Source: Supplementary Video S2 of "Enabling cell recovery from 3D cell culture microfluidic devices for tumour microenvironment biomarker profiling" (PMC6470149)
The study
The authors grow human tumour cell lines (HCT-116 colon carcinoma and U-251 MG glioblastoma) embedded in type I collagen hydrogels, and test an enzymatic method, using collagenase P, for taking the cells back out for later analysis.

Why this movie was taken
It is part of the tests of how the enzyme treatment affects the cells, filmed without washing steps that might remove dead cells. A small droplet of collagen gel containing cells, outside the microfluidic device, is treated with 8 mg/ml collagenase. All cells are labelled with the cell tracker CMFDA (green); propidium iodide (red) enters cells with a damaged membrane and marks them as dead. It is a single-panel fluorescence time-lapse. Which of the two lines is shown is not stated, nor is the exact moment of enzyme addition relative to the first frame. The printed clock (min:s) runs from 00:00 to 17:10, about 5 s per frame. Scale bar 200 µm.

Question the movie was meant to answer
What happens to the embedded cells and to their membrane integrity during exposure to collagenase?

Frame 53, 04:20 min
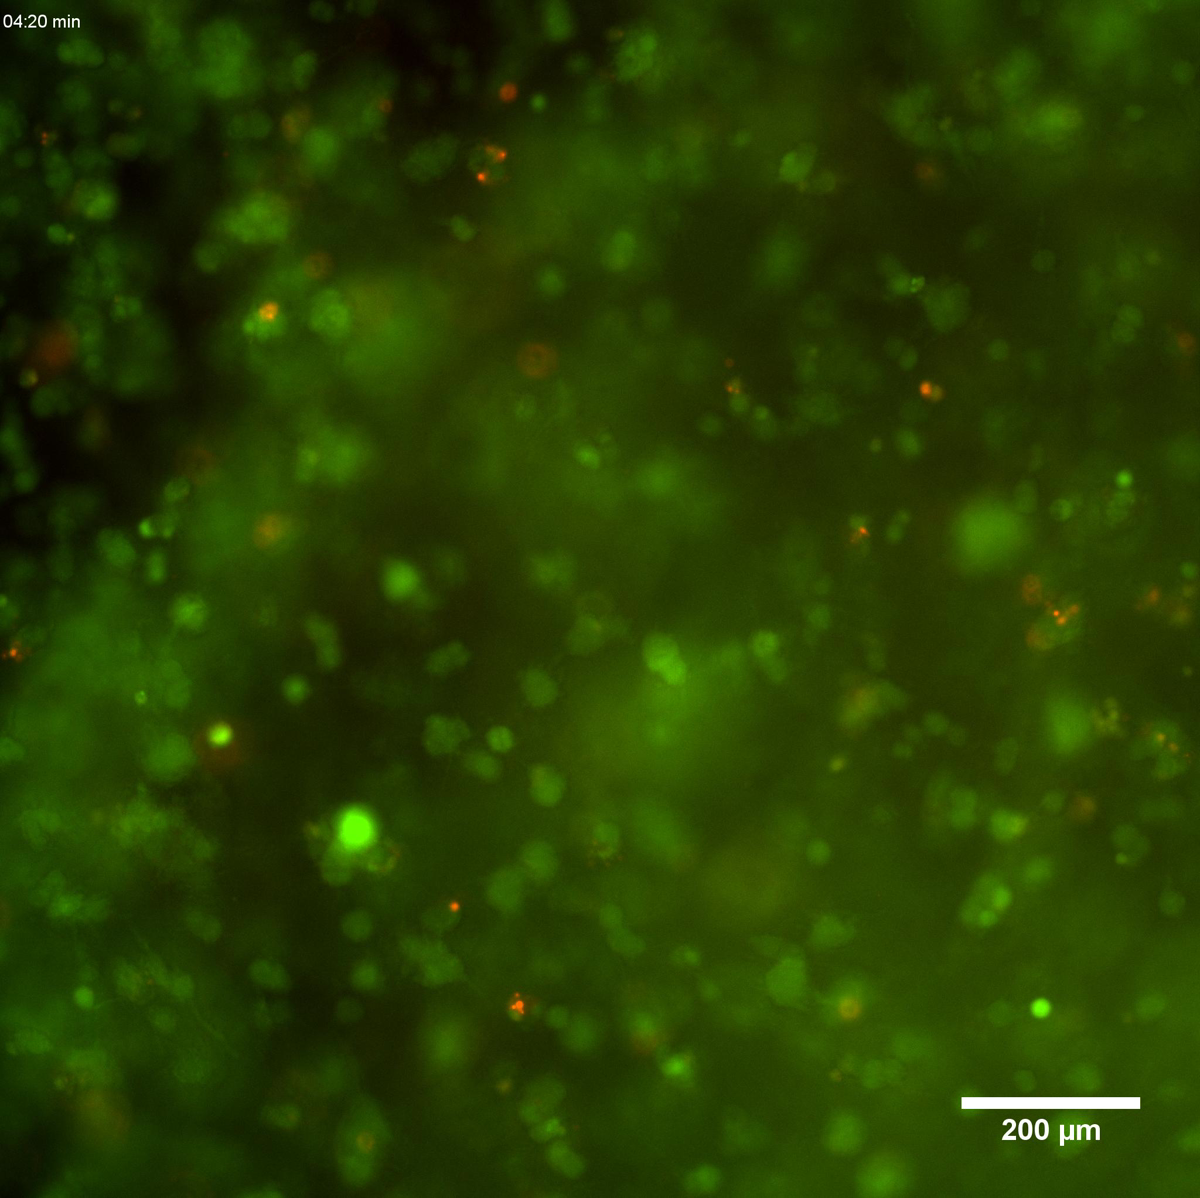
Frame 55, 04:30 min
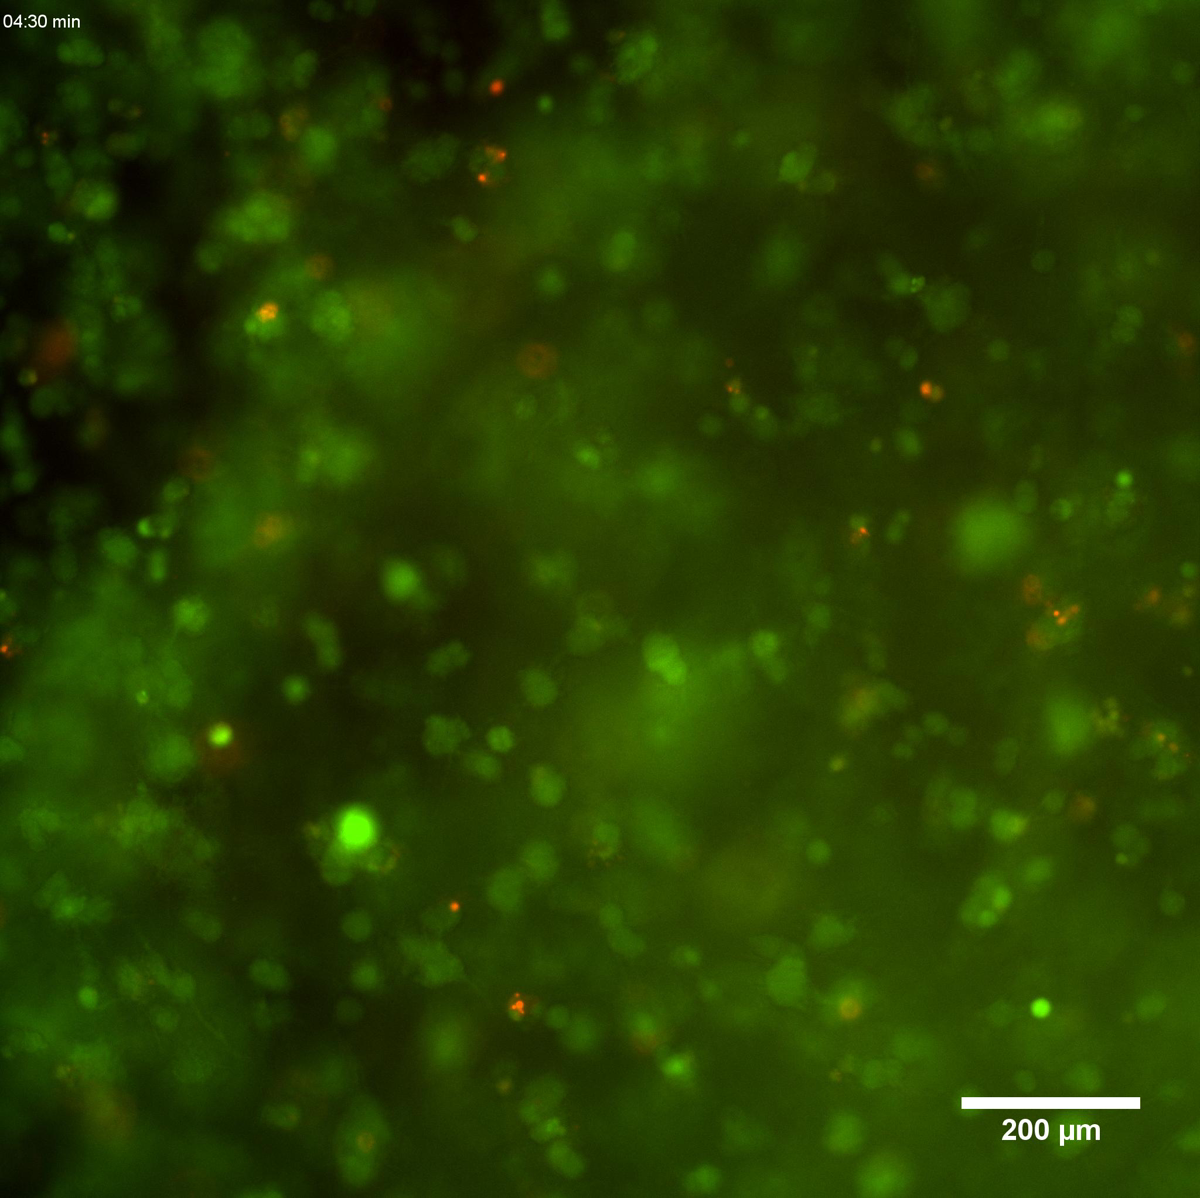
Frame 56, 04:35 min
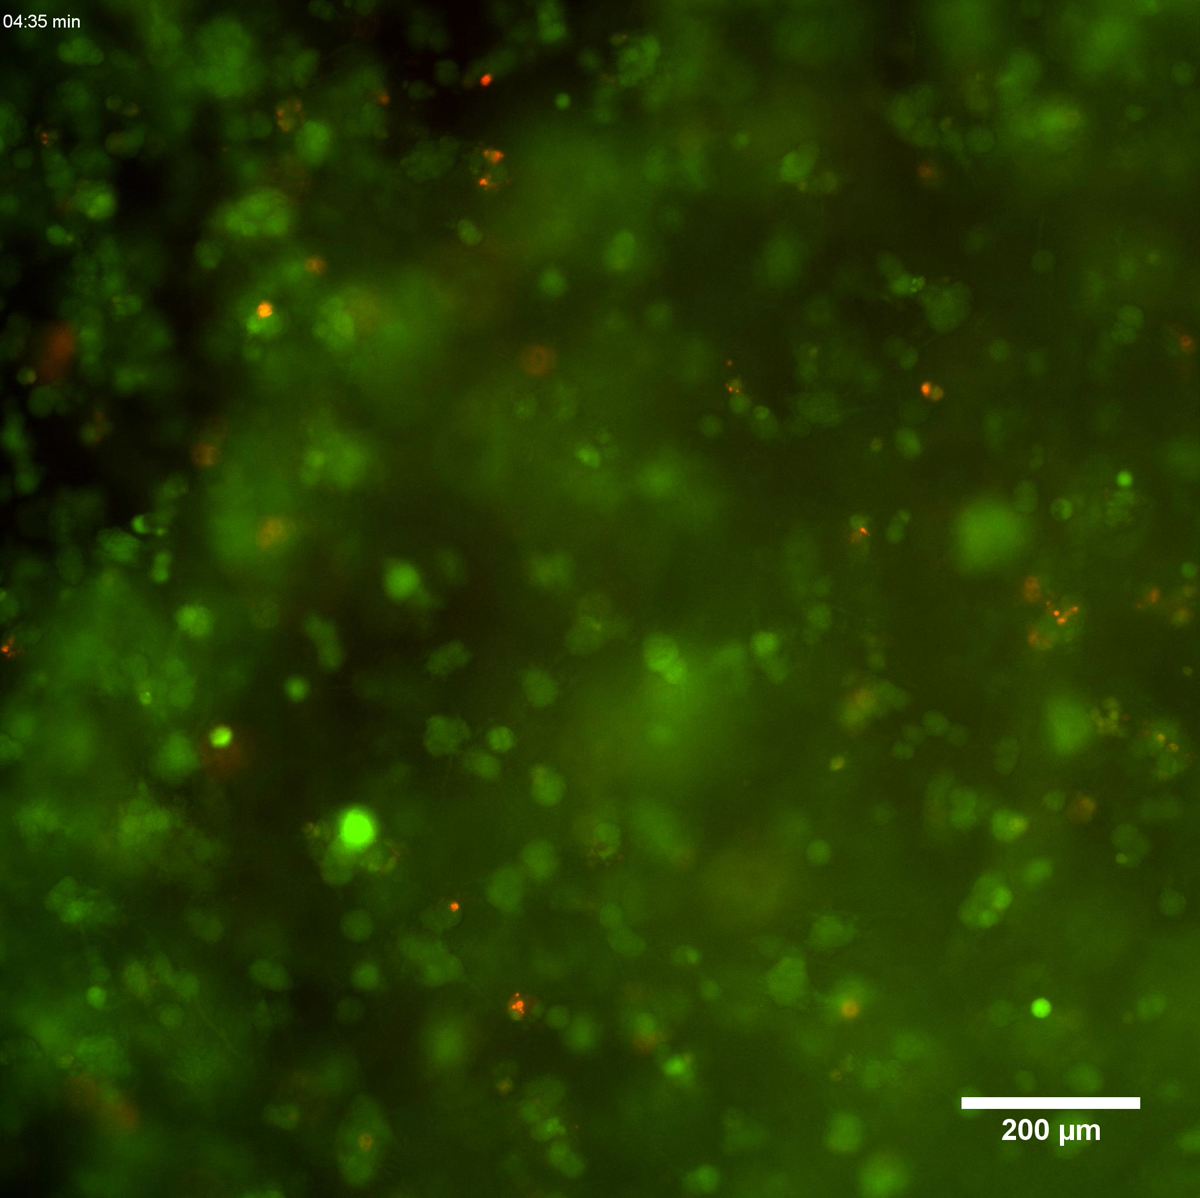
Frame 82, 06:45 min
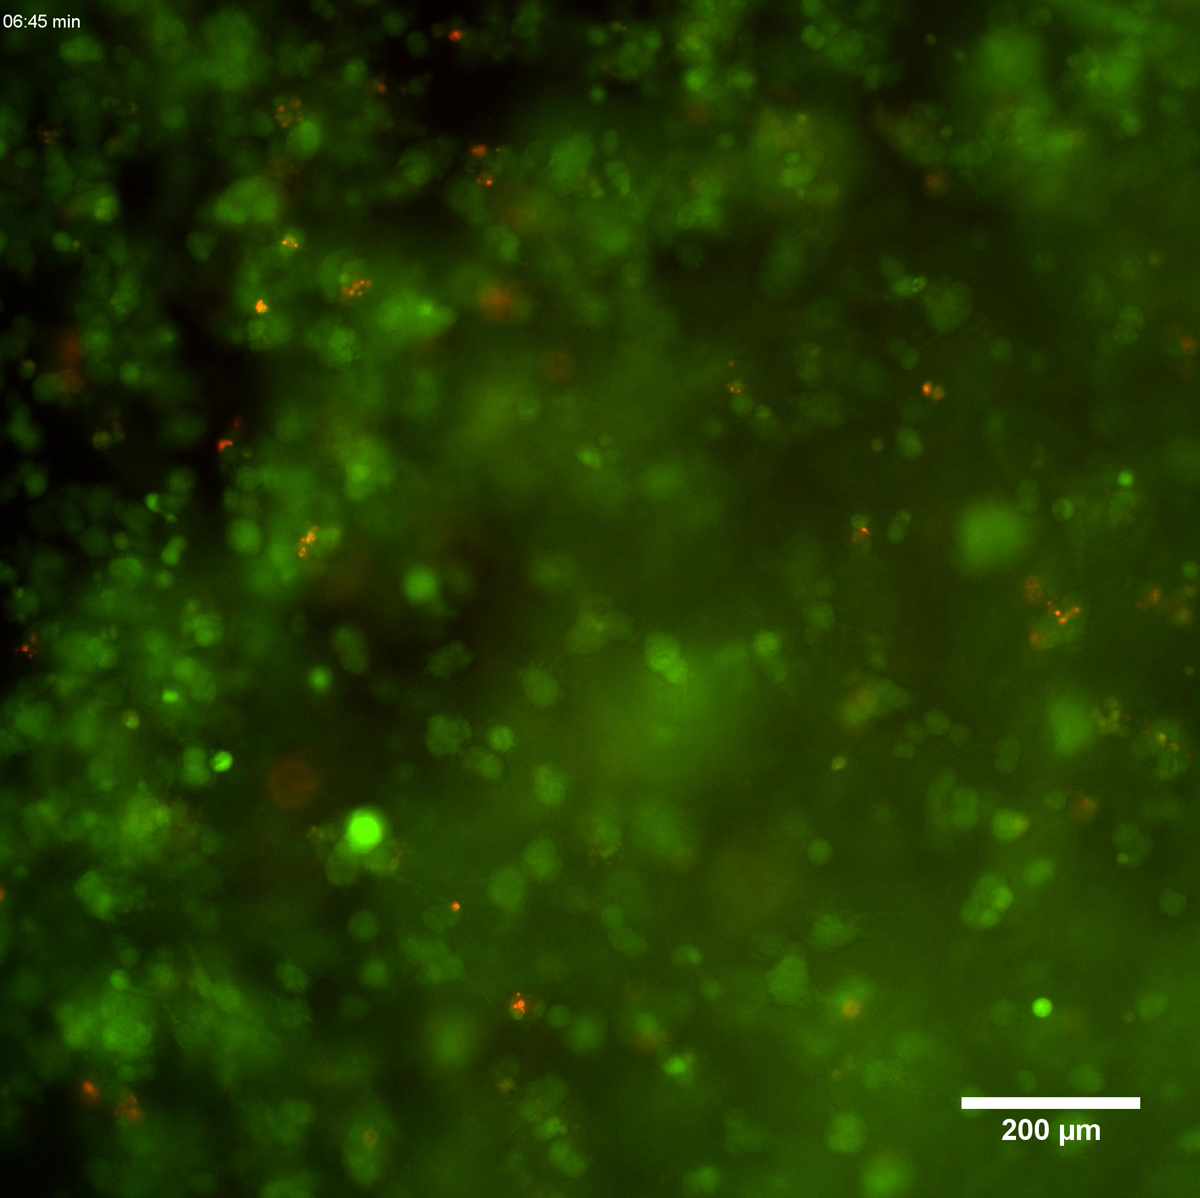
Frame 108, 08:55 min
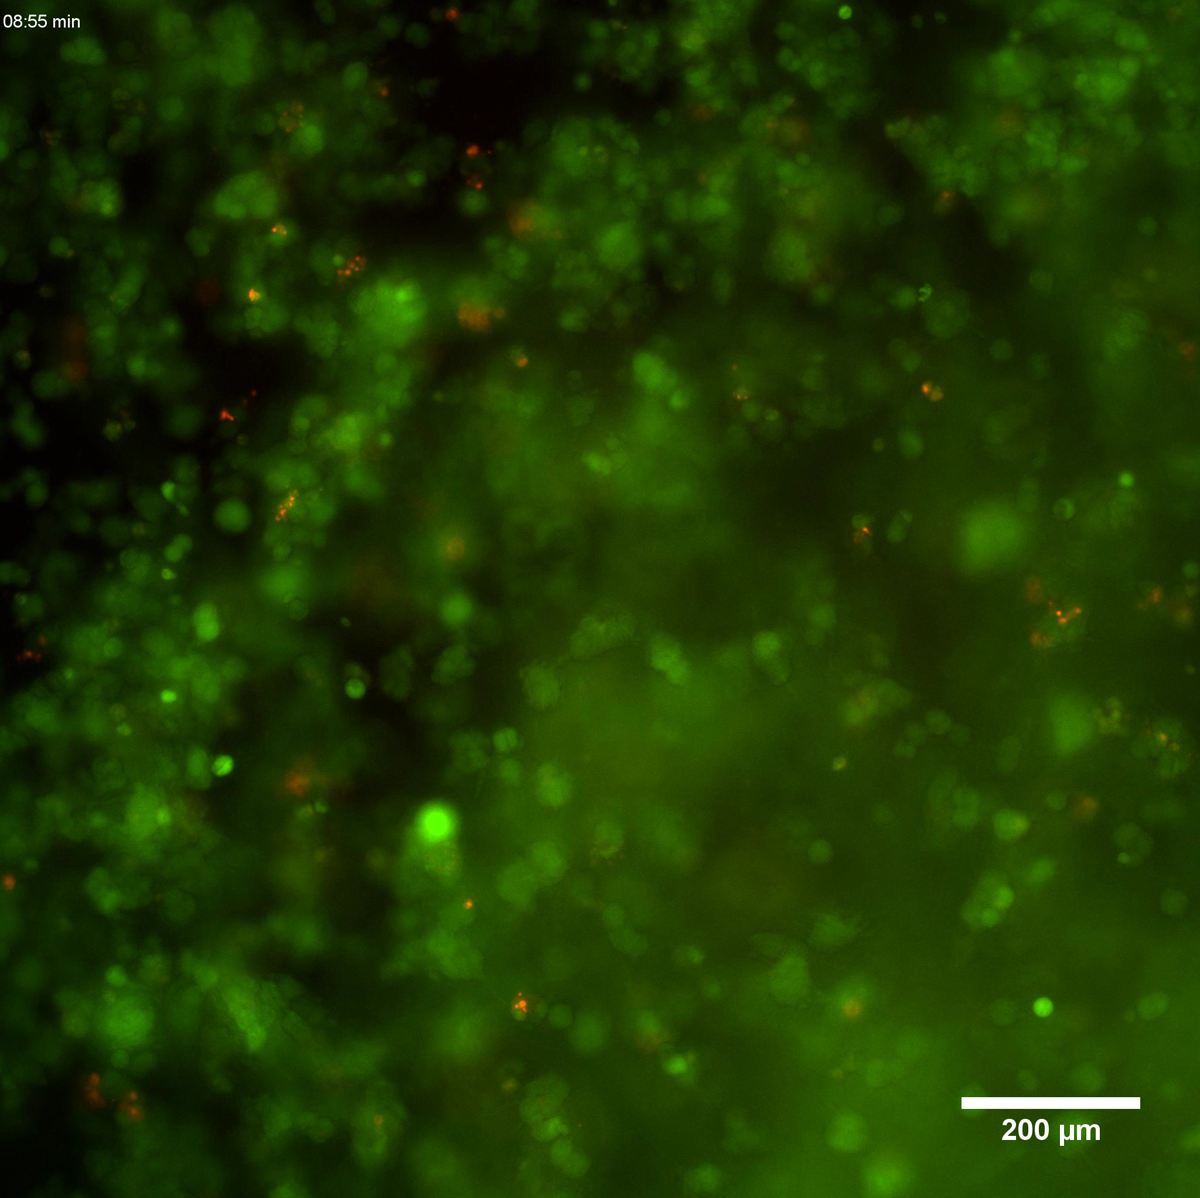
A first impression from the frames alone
Cells seem to make an out-of-focus excursion while moving inward, then return to focus, as if the gel lifts before it collapses. Seen: the dead cell's propidium blur widens to a faint ring by about 06:20 to 06:45 while it moves inward, then tightens into specks from about 07:50. The strongly CMFDA-labelled cell looks hazier with a larger halo during its inward run (about 07:50 to 08:45) and compact again by about 10:15, before the second refocus. Inference: simple settling through the focal plane should not give blur followed by recovery at a fixed focus. In a dome-shaped droplet, cutting the border could let tensioned gel retract toward the thicker centre and upward, before digestion lets the cells sink. This would join the inward-then-back motion and the depth changes in one arc. Only two objects show it clearly, and the 04:35 refocus overlaps the start for one of them.

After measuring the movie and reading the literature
One bright cell briefly leaves focus and returns
As the dissolving gel border passes, one bright cell and a speck beside it go out of focus and come back, but the dead cell first cited does not, only 1 of 67 other tracked moving spots does, and the film cannot show whether they move up or down.

The tests that would decide this finding cannot be run here: there are no z-stacks, no calibrated defocus series, no second droplet and no untreated control movie. What can be checked is whether the blur comes and goes.

The first reader named two objects. The dead cell fails. It is a compact bright cell overlapping a large defocused propidium disc that is present from the first frame. When the border arrives they separate, which looks in the overview like a blur widening into a ring. The disc radius is about 25 px at the start and 26 px at frame 82, with a rise of about 2 px after frame 58 that is close to the fit scatter; then it falls until it resolves into specks. Most of its inward run precedes that tightening.

The strongly labelled cell holds. Its edge gradient drops from about 19 to 12 and returns to 20, its saturated core halves and recovers, and its halo widens and narrows between frames 84 and 114, during its fastest motion. The abrupt refocus steps lie outside this span and a compact speck about 110 px away keeps its width, so the stage is not the cause. A satellite of the same cluster blurs slightly earlier and recovers its fine detail to about 80%, though its width recovers only partly. Two cells farther up look similar by eye. The neighbouring ring-shaped cell looks textured, but its measured fine detail falls, so it is not a clean control.

It is not general. Among 67 moving blobs, 1 shows blur and recovery, 21 tighten and most of the rest change little. Sharpness carried with the flow shows as many humps as dips, and falls slightly overall across peak motion. Both tests are weak for single cells, so a rarer local event remains possible.

My reading, for this one group only, is a local change in depth as its gel support is cut (about 60%). The blur is seen; axial motion, its direction and its cause are inferred. Haze or scatter from the passing border is the main rival (about 20%). A general lift of the margin is unlikely on these counts, and upward motion is undecided.

The source text and the Fig. S2 legend use this movie for viability alone. The Fig. S2 images could not be opened. Figures 2 and 4 show fibre loss and reseeded cells, and the other movie has no cells. The nearest paper opened shows residual strain in cell-laden collagen without enzyme digestion. I found no report of this excursion, but it is a minor mechanical detail.

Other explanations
1. The whole gel margin lifts and retracts before sinking (first reader; about 12% as a general event). For: outside-in order of two objects; the PI disc moves inward before it tightens; two upper cells look similar by eye. Against: 1 of 67 blobs; dips no commoner than humps; the PI disc makes no clear excursion; sign of defocus unknown.
2. Optical effect: haze, scatter or refraction from the dense moving border (about 20%). For: overlapping hazy cells at f92-106; fine detail of the neighbour falls too; net sharpness falls across moving regions. Against: the satellite spreads as well as dims, the bright cell's halo widens on its clear upper side, and its flux does not fall.
3. Cells dip below the plane and are pushed back up: a variant of the local motion that cannot be separated from lifting here.
4. Manual refocus or stage drift: excluded as the cause for f57-126 (no abrupt step; steady speck).
5. Swelling or bursting of the dead nucleus: unlikely. Disc size is near constant from f1, it resolves into specks, and these sharpen at the 127->128 refocus.

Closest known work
PMC5635002 (passages read) is the nearest on mechanism: cell traction deforms collagen gels, and releasing it leaves partial, irreversible relaxation, so stored strain in cell-laden collagen is plausible. Different: cytochalasin, no collagenase, no digesting border, no axial excursion in the passages read.
PMC6470149 (source, passages read): same movie, viability and fibre loss only.
PMC4557086 (passages read): ring size of out-of-focus particles gives depth after calibration; same optics, no gel.
PMC7709630 and PMC4940411 (abstract openings only): collagenase on collagen gels, and on strained lung tissue.
Left as new: one cell and its satellite blurring and recovering as a collagenase border passes, a small observation without a tested cause.

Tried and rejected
Early bright-cell profile runs had wrong coordinates and were discarded; a check gave position and saturated area, a check the usable profiles. A first blob tracker returned nothing. The automatic satellite tracker jumped to another object after about f94 and was replaced by a hand-guided track. The sign of defocus could not be decided from ring shape or the refocus steps. The two upper cells were not measured. My earlier statement that most cells simply come into focus is withdrawn: only 21 of 67 blobs shrink monotonically and net sharpness falls in moving regions. The literature search covered titles and abstracts only.

